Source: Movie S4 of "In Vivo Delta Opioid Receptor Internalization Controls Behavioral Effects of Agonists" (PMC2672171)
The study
The authors use knock-in mice in which the delta opioid receptor, a G protein-coupled receptor, is replaced by a functional fluorescent version (DOR-eGFP) expressed at physiological levels. They compare delta receptor agonists, looking at where the receptor is in neurons and at pain responses in the animals.

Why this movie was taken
It belongs to a set filming live primary neurons exposed to different agonists or concentrations. Here a primary hippocampal neuron, cultured from newborn DOR-eGFP mice and used at 10 to 14 days in vitro, receives ARM390, a synthetic delta agonist derived from SNC80. The caption gives 1 µM, although a phrase in the text could imply 10 µM. Green is DOR-eGFP, the only marker. Single panel, real-time confocal imaging, 63× objective (zoom 4×), 37°C. Agonist is added at time 0 and stays in the bath. Recording covers 60 min with increasing intervals between images, so frames are not evenly spaced in time. No clock or scale bar is visible in the two frames supplied.

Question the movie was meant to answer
Does the distribution of DOR-eGFP in the neuron change over the hour after this agonist is added, and if so how, when and where?

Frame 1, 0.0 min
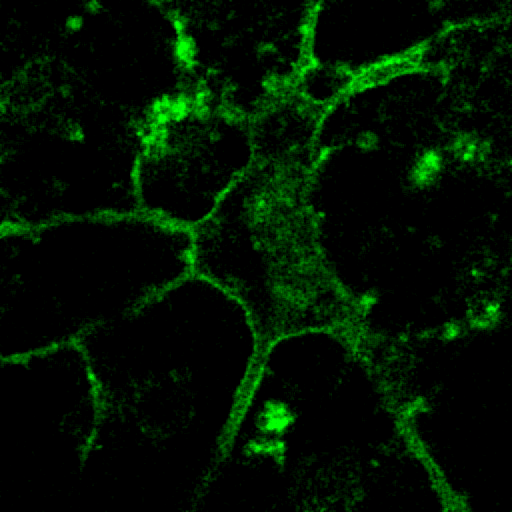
This hippocampal neuron carries its delta opioid receptors mainly at the surface, ready to meet an extracellular agonist. DOR is a Gi/o-coupled receptor: once activated, it typically lowers cAMP, opens GIRK potassium channels and restrains calcium channels, damping excitability. In other work, strong agonists also trigger receptor phosphorylation and arrestin binding, then clathrin-mediated endocytosis, with much of the DOR sorted to lysosomes. Agonists differ in how strongly they drive this second branch, and ARM390 is being tested for it here. Because eGFP is fused to the receptor, the signal reports where the receptor is, not whether it is signalling.

At agonist addition, DOR-eGFP traces the cell body's border and runs as paired edges along several dendrites, as expected for membrane receptor seen in optical section. A fainter, grainy signal fills part of the soma, probably receptor in the biosynthetic pathway or internal stores; the dark area beside it is probably the nucleus. Few discrete puncta are visible inside the soma. The bright clumps away from the main processes may be debris or neighbouring cells, so they are poor evidence of endocytosis. Internalization should thin the surface outline as puncta accumulate beneath it; retention should leave the outline continuous.

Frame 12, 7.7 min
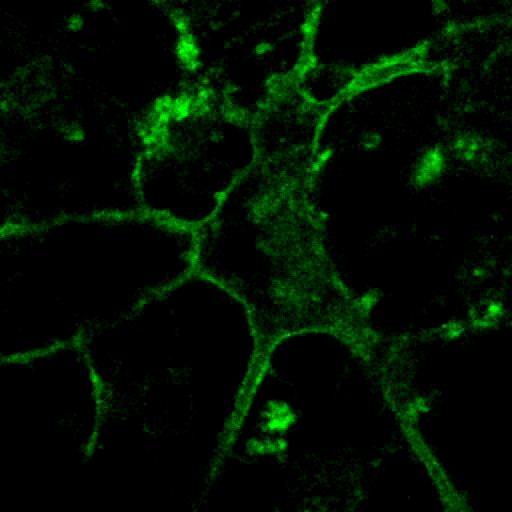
The neuron is keeping its delta receptors at the surface nearly eight minutes into agonist exposure. DOR-eGFP still draws a continuous outline around the cell body and paired edges along the thicker dendrites, and the grainy somatic pool has not resolved into a growing set of puncta. One small bright bump on the soma membrane, present from about 5 min, stays at the border; it could be a receptor cluster or a membrane protrusion, and alone it does not show uptake. The soma dims slightly, as do bright clumps outside the neuron, so bleaching accounts for that.

At micromolar concentration, ARM390 has probably bound many receptors within the first few minutes, so slow binding is an unlikely explanation. Staying at the surface this long does not yet mark ARM390 as a weak internalizer: in this study's companion films, neurons given Met-enkephalin or SNC80, which do internalize DOR, also look smooth-edged at about this point. Receptors may be coupling to Gi/o while phosphorylation, arrestin recruitment and clustering are still too early or too sparse to resolve. Uptake balanced by rapid recycling would look the same, and the signal cannot show whether the receptors are active.

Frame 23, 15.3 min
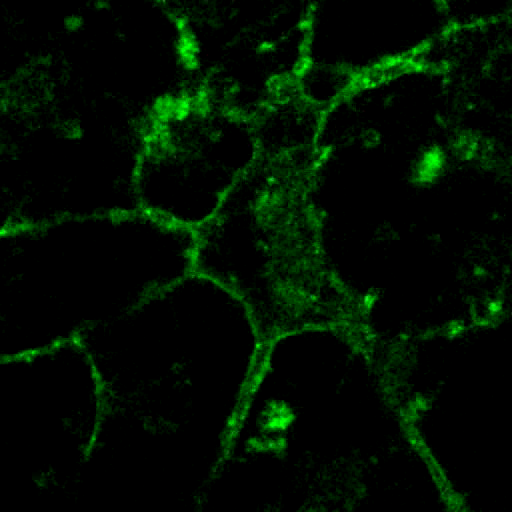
The neuron is just beginning to gather its delta receptors into clusters, while most remain along the surface a quarter of an hour into ARM390 exposure. Until about 13 min DOR-eGFP outlines the soma and lines the thicker dendrites evenly. From about 14 min a brighter spot forms partway along the lower dendrite and stays at that site in successive frames; by 15.3 min another has appeared at this dendrite's base, its edges look more beaded, and a small spot lies within the upper soma. The grainy somatic pool has barely brightened. The earlier bump on the soma membrane has flattened into the outline without a punctum visibly moving inward, which favours a transient cluster or membrane protrusion over a forming endosome.

Receptors are probably concentrating in clathrin-coated pits or entering the first endosomes, since in other cells arrestin-bound receptor clusters before it is taken up. In dendrites this thin, clusters at the membrane and endosomes just beneath it cannot be separated. The slight sideways and focal shifts around this time could sharpen a spot, but would not readily hold one bright at a single dendritic site.

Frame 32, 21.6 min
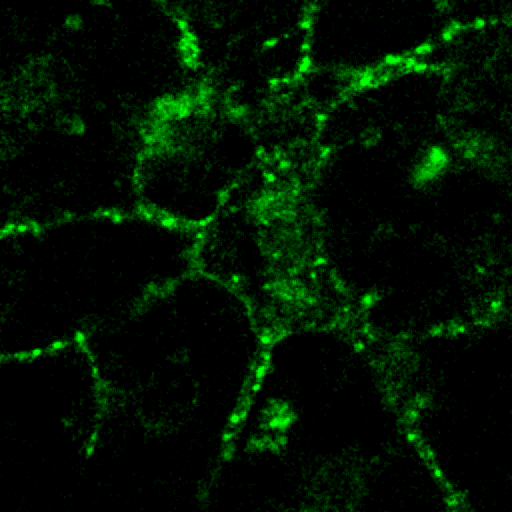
The neuron is now gathering delta receptors into discrete clusters, and part of the surface pool is probably being endocytosed. Small DOR-eGFP spots become more numerous in the soma from about 17-18 min. By 19.5 min they are bright and recur in successive frames, mainly near the bases of the upper dendrites. The soma outline is fainter and broken in places, and smooth dendritic edges have become strings of puncta, the beads roughly half again as bright as at 15 min or more. The somatic signal rises by about a third over the same minutes. Loss at the border alongside gain of spots fits receptors concentrating in clathrin-coated pits, then entering early endosomes.

Spots well inside the soma outline support uptake, whereas dendritic ones could still be surface clusters, since these processes are thin. A focus shift could dim the outline but would not readily explain puncta appearing in the soma and all along the dendrites together. The beading at 15 min was probably the start of this process. The delay need not reflect slow arrestin recruitment by ARM390, because in companion films Met-enkephalin and SNC80 produce puncta after a similar number of frames. Images were probably closer together early on, so the true lag is likely shorter than the nominal time.

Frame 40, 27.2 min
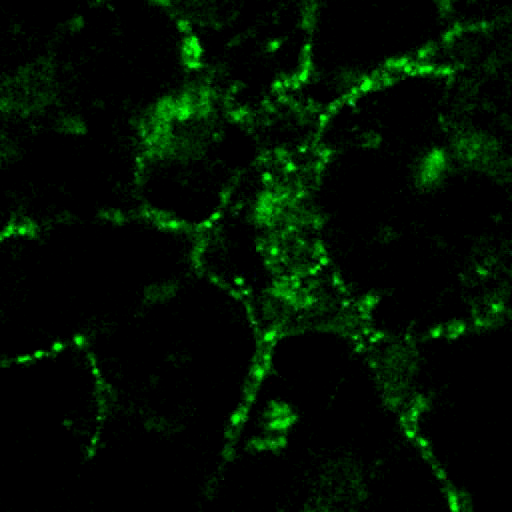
The neuron keeps moving delta receptors from its edges into discrete clusters, a steady continuation rather than a new phase. DOR-eGFP puncta in the soma rise from about 20 to nearly 30 in a section, and a few near its upper end and lateral edge recur in successive frames, so they are not just noise. Those well inside the soma outline are probably early endosomes, but no punctum can be followed from the membrane inward.

Receptor still lies along the soma border and dendritic edges, although these are more broken and beaded. The border between the two lower dendrites has faded by about a third, while clumps outside the neuron fade only about a tenth, so bleaching does not account for all of its loss. This fits progressive uptake, partial so far, perhaps offset by recycling.

One dendrite and a nearby fainter process dim along their length while other segments sharpen, so the focal plane is shifting a little. The section is not simply grazing the upper membrane, however: the nucleus remains a dark space beside the puncta, so those in the adjoining cytoplasm lie within the cell body's depth rather than being surface clusters seen face-on.

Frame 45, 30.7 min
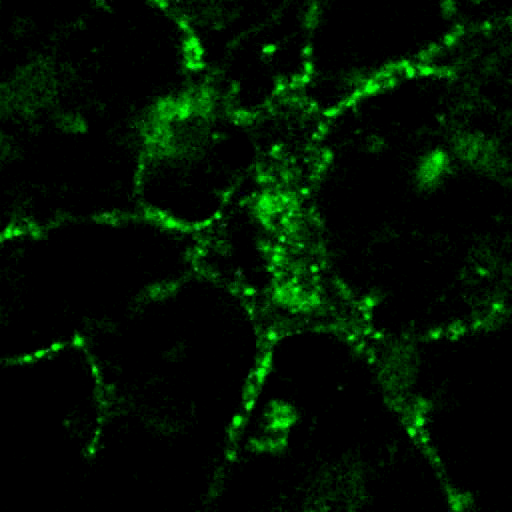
The neuron continues to shift delta receptors inward, and the somatic pool is now gathering in two places. Over these three and a half minutes the patches in the upper and lower soma each brighten by about a quarter, while puncta become more numerous around and between them. The patches lie where the grainy pool was already slightly denser before any puncta formed. Receptor-bearing endosomes may therefore be converging on an existing perinuclear region, as microtubule transport would bring about, although newly made receptor building up in Golgi would look similar.

Puncta change position or brightness from one image to the next, as mobile endosomes or secretory vesicles would, and none can be followed in from the membrane. The main dendrites still carry beaded, partly paired edges, so considerable receptor remains in them, either at the surface or in endosomes just beneath it. The lateral soma border fades while one neighbouring process becomes more continuous, so a drifting section complicates the reading of that border. Drift alone would not readily raise the soma's share of the receptor as it does here.

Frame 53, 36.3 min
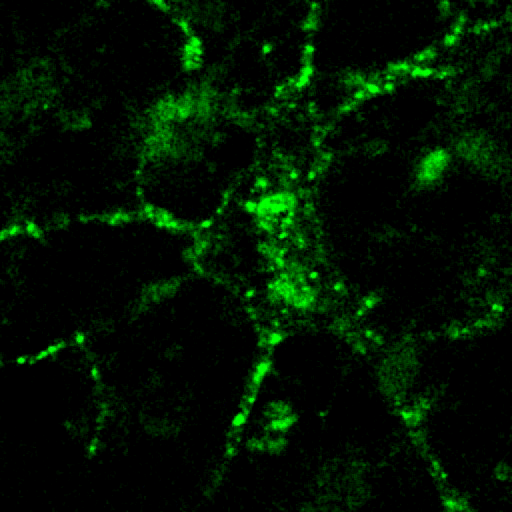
The neuron is concentrating its somatic receptor pool into two compact bodies, one toward the upper end of the soma and one toward the lower, while beaded receptor stays in the dendrites. Both bodies brighten by a further tenth or so, and the upper patch grows denser through 34-36 min to end as a sharply bounded cluster, with grainy signal and mobile puncta between them. This could be endosomes converging along microtubules toward late endosomes and lysosomes, where internalized DOR is often sent; in cultured hippocampal neurons another delta-active agonist increased DOR overlap with the lysosomal marker LAMP1 by an hour (PMC7583997). Golgi or another biosynthetic store remains possible, since no puncta can be followed into either body.

The soma's lower border, between the two lower dendrites, is hard to see by the last frame, which could mean surface loss, a shifted optical section or both. The main dendrites remain receptor-rich, but their signal is now beads rather than smooth edges, so it no longer shows that receptor is at the surface. The rise in both bodies while the border fades continues the inward redistribution.

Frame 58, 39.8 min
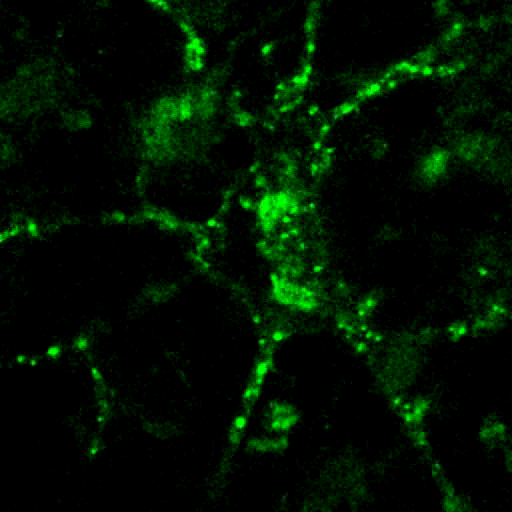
The neuron is maintaining two dense somatic receptor pools, one toward the upper end of the soma and one toward the lower, and their brightness now nearly levels off. The upper body seen at 36.3 min persists in every image, so it is a real compartment rather than noise, although its outline loosens. Small DOR-eGFP puncta shift around and between the two pools, and one beside the upper body looks more separate by 39 min. This would suit endosomes or secretory carriers exchanging with a perinuclear late-endosomal or Golgi pool, but the marker cannot tell these apart and no punctum can be followed in from the membrane.

The lower soma border briefly reappears at 37 min before fading again, so small focus changes affect how it looks from frame to frame. In a thin process of the lower dendritic field, signal between the beads falls by about half while the beads stay bright, so receptor there sits increasingly in clusters. Overall the somatic share of the receptor still edges up slightly, so the pools are being held or slowly fed, perhaps with arrival and loss partly balanced.

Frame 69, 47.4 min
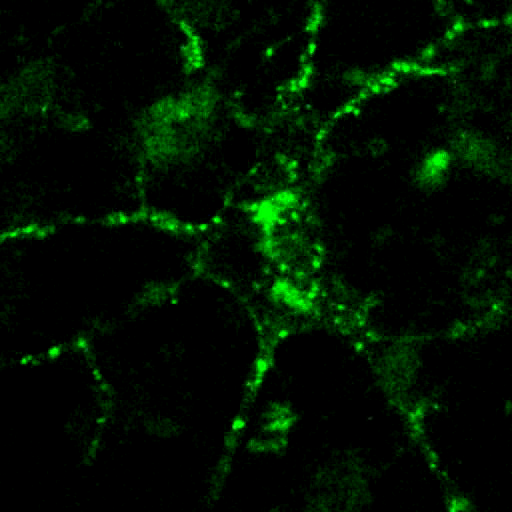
The neuron is keeping its delta receptors in two dense somatic pools, and the upper one appears to be exchanging with or collecting nearby vesicles. Several DOR-eGFP puncta hover beside this body's lateral edge, shifting between images through about 45 min. By 47.4 min they are no longer separate, and the body has a compact centre with an extension on that side. This is the best hint so far of carriers joining a perinuclear compartment, although no single punctum can be tracked into it. Late endosomes or lysosomes are plausible, but so is Golgi receiving or releasing receptor.

From about 44.7 min, a few puncta also recur along the opposite side of the lower soma; they could be peripheral endosomes or membrane clusters. In the lower dendrite the signal between the bright beads falls by about half while the beads hold and outside clumps fade only about a tenth. Receptor is therefore being left in discrete structures as the smooth edge thins, which suits continuing uptake from the dendritic membrane. One lateral dendrite looks more continuous while fainter branches dim, so a focus shift may contribute. The long-lived beads still carry much receptor, but they need not be at the surface.

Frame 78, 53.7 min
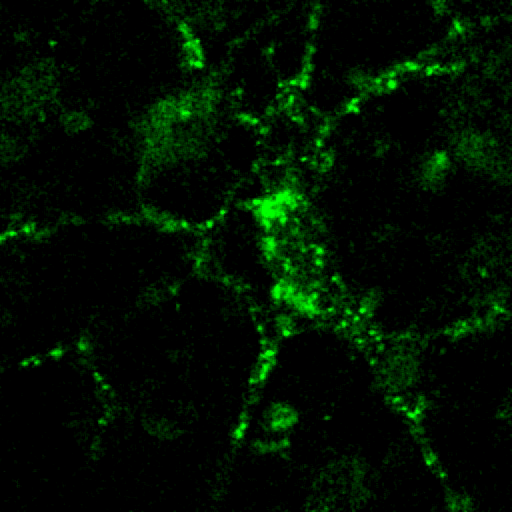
The neuron is holding its delta receptors in the same two dense somatic pools, with little net change in either. Small DOR-eGFP puncta reappear beside the upper body from 48.8 min, which weakens my 47.4 min hint that carriers had joined it. A smaller cluster along the soma's side between the pools becomes more distinct and persists, suggesting that receptor-bearing compartments are spread around the cell centre, as Golgi or late endosomes could be. The brightest part of the upper body is near the top of the display range, so modest growth there would be hidden.

At the base of the lower lateral dendrite, puncta become more numerous from about 50 min and recur through 53.7 min. They could be endosomes or secretory carriers at the soma-dendrite junction, or clusters in membrane coming into focus.

Several dendrites look dimmer and more fragmented at the end. Separate clumps nearby dim too, so bleaching and focus drift contribute, but the soma holds its signal meanwhile and its share of the receptor rises. Arrival probably offsets bleaching, or dendritic receptor is still being lost to the soma or to degradation. A level somatic signal therefore does not mean trafficking has stopped.

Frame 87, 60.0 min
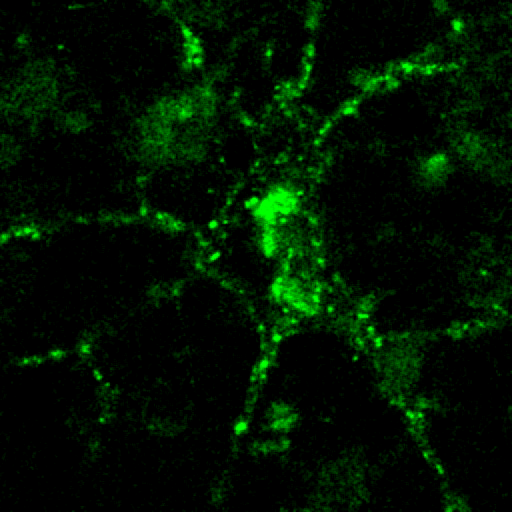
The neuron ends the hour with a large part of its delta receptor in dense somatic compartments and the rest mostly as beads along its dendrites. From about 56 min both somatic bodies look denser, by roughly a sixth, and the cluster below the upper one draws out into a nearly continuous strip along one side of the soma. Dendrites and outside clumps brighten in the same frame as this step, so focus or signal level explains part of it, but several dendrites fall back while the pools stay high. Linked, position-stable compartments suit a Golgi ribbon or clustered late endosomes; eGFP cannot separate newly made receptor from internalized receptor.

Puncta at the lower dendrite's base become fewer but persist, and bright puncta appear along the soma border beside the nucleus in the last two minutes. A thin neighbouring process becomes continuous near 57-58 min and breaks up again by 60 min, so focus or noise can mimic surface loss.

The somatic border is far less continuous than at the start, and receptor that was smooth along it and the dendrites is now in clusters and central pools. This fits substantial, slowly built internalization, although some receptor may remain at the surface and the signal cannot show whether it is still signalling.

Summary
Delta receptors are Gi/o-coupled membrane proteins. In other work, agonists can also drive them through phosphorylation, arrestin binding and clathrin endocytosis, often on to lysosomes. At 0 min this neuron carried DOR-eGFP as smooth outlines around the soma and as paired dendritic edges, over a faint somatic pool. Little changed until about 14 min, when the first lasting spots formed in the lower dendrite. By 21.6 min the dendritic edges had become strings of puncta, the soma outline was broken, and spots appeared inside. From about 28 min receptor gathered in two somatic bodies, at sites that were already slightly denser at the start. They brightened until about 36 min, nearly levelled off, and gained a little more after 56 min. Between about 37 and 47 min the smooth signal between dendritic beads thinned in two processes.

The best reading is progressive endocytosis with delivery toward perinuclear late endosomes or lysosomes. Somatic signal doubled while outside clumps lost half of theirs, and the soma's signal relative to the sampled border and dendrites rose nearly threefold. Substantial receptor remains in dendrites, mostly as beads, perhaps partly at their surface.

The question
Yes, the distribution changes. Clustering starts at roughly 14-16 min in dendrites, with somatic puncta by 17-20 min; perinuclear accumulation follows, clear by 36 min. Bleaching cannot explain pools that brighten while neighbouring clumps dim. Focus drifts, but the nucleus stays dark beside the growing pools, so the section never simply grazed the cell surface. Times are nominal: intervals lengthened during recording, so the true lag is probably shorter.

The companion films act as comparisons. A neuron given 100 nM ARM390 kept its outline, and its pre-existing perinuclear puncta did not build up, so imaging alone does not produce this sequence. Met-enkephalin and SNC80 at 100 nM produced puncta after a similar number of frames. The effect here is therefore probably concentration-dependent. In a cell assay ARM390 recruited arrestins with EC50 values of about 116 and 346 nM, against 12 and 43 nM for SNC80 (PMC9428791), which would suit this. Against it, 1 µM ARM390 did not recruit beta-arrestin2 to DOR in rat trigeminal neurons (PMC4131480).

The movie answers when and where the pattern changes clearly, but the mechanism only partly. No punctum was tracked from membrane to interior, Golgi receptor looks identical, and there is one cell, without vehicle or antagonist. The uncertain dose (1 or 10 µM) limits comparison.

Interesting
1. The delay before clustering is not peculiar to ARM390, since the internalizing agonists show a similar one in this setup. Drug mixing in the bath, receptor phosphorylation or pit formation at native receptor levels could set it (fairly sure of the similarity, unsure of the cause). Film all three agonists at several doses and fixed short intervals, with GRK or dynamin inhibitors.

2. A bright punctum in the lower dendrite forms at about 14 min and stays near one site to 60 min, while others around it change. It could be a local endosomal station or an endocytic hotspot near a synapse (confident that the site persists, unsure what it is, because successive puncta could occupy it). Test with rapid imaging, photobleaching recovery, and clathrin, Rab5 and PSD-95 markers.

3. Two separate somatic bodies build up, linked late by a strip along one side. They could be lysosomes receiving receptor or a Golgi ribbon (sure they brighten, unsure of their identity). Test with LAMP1 and Golgi markers, cycloheximide, and antibody-feeding of an extracellular receptor epitope to separate internalized from newly made receptor.

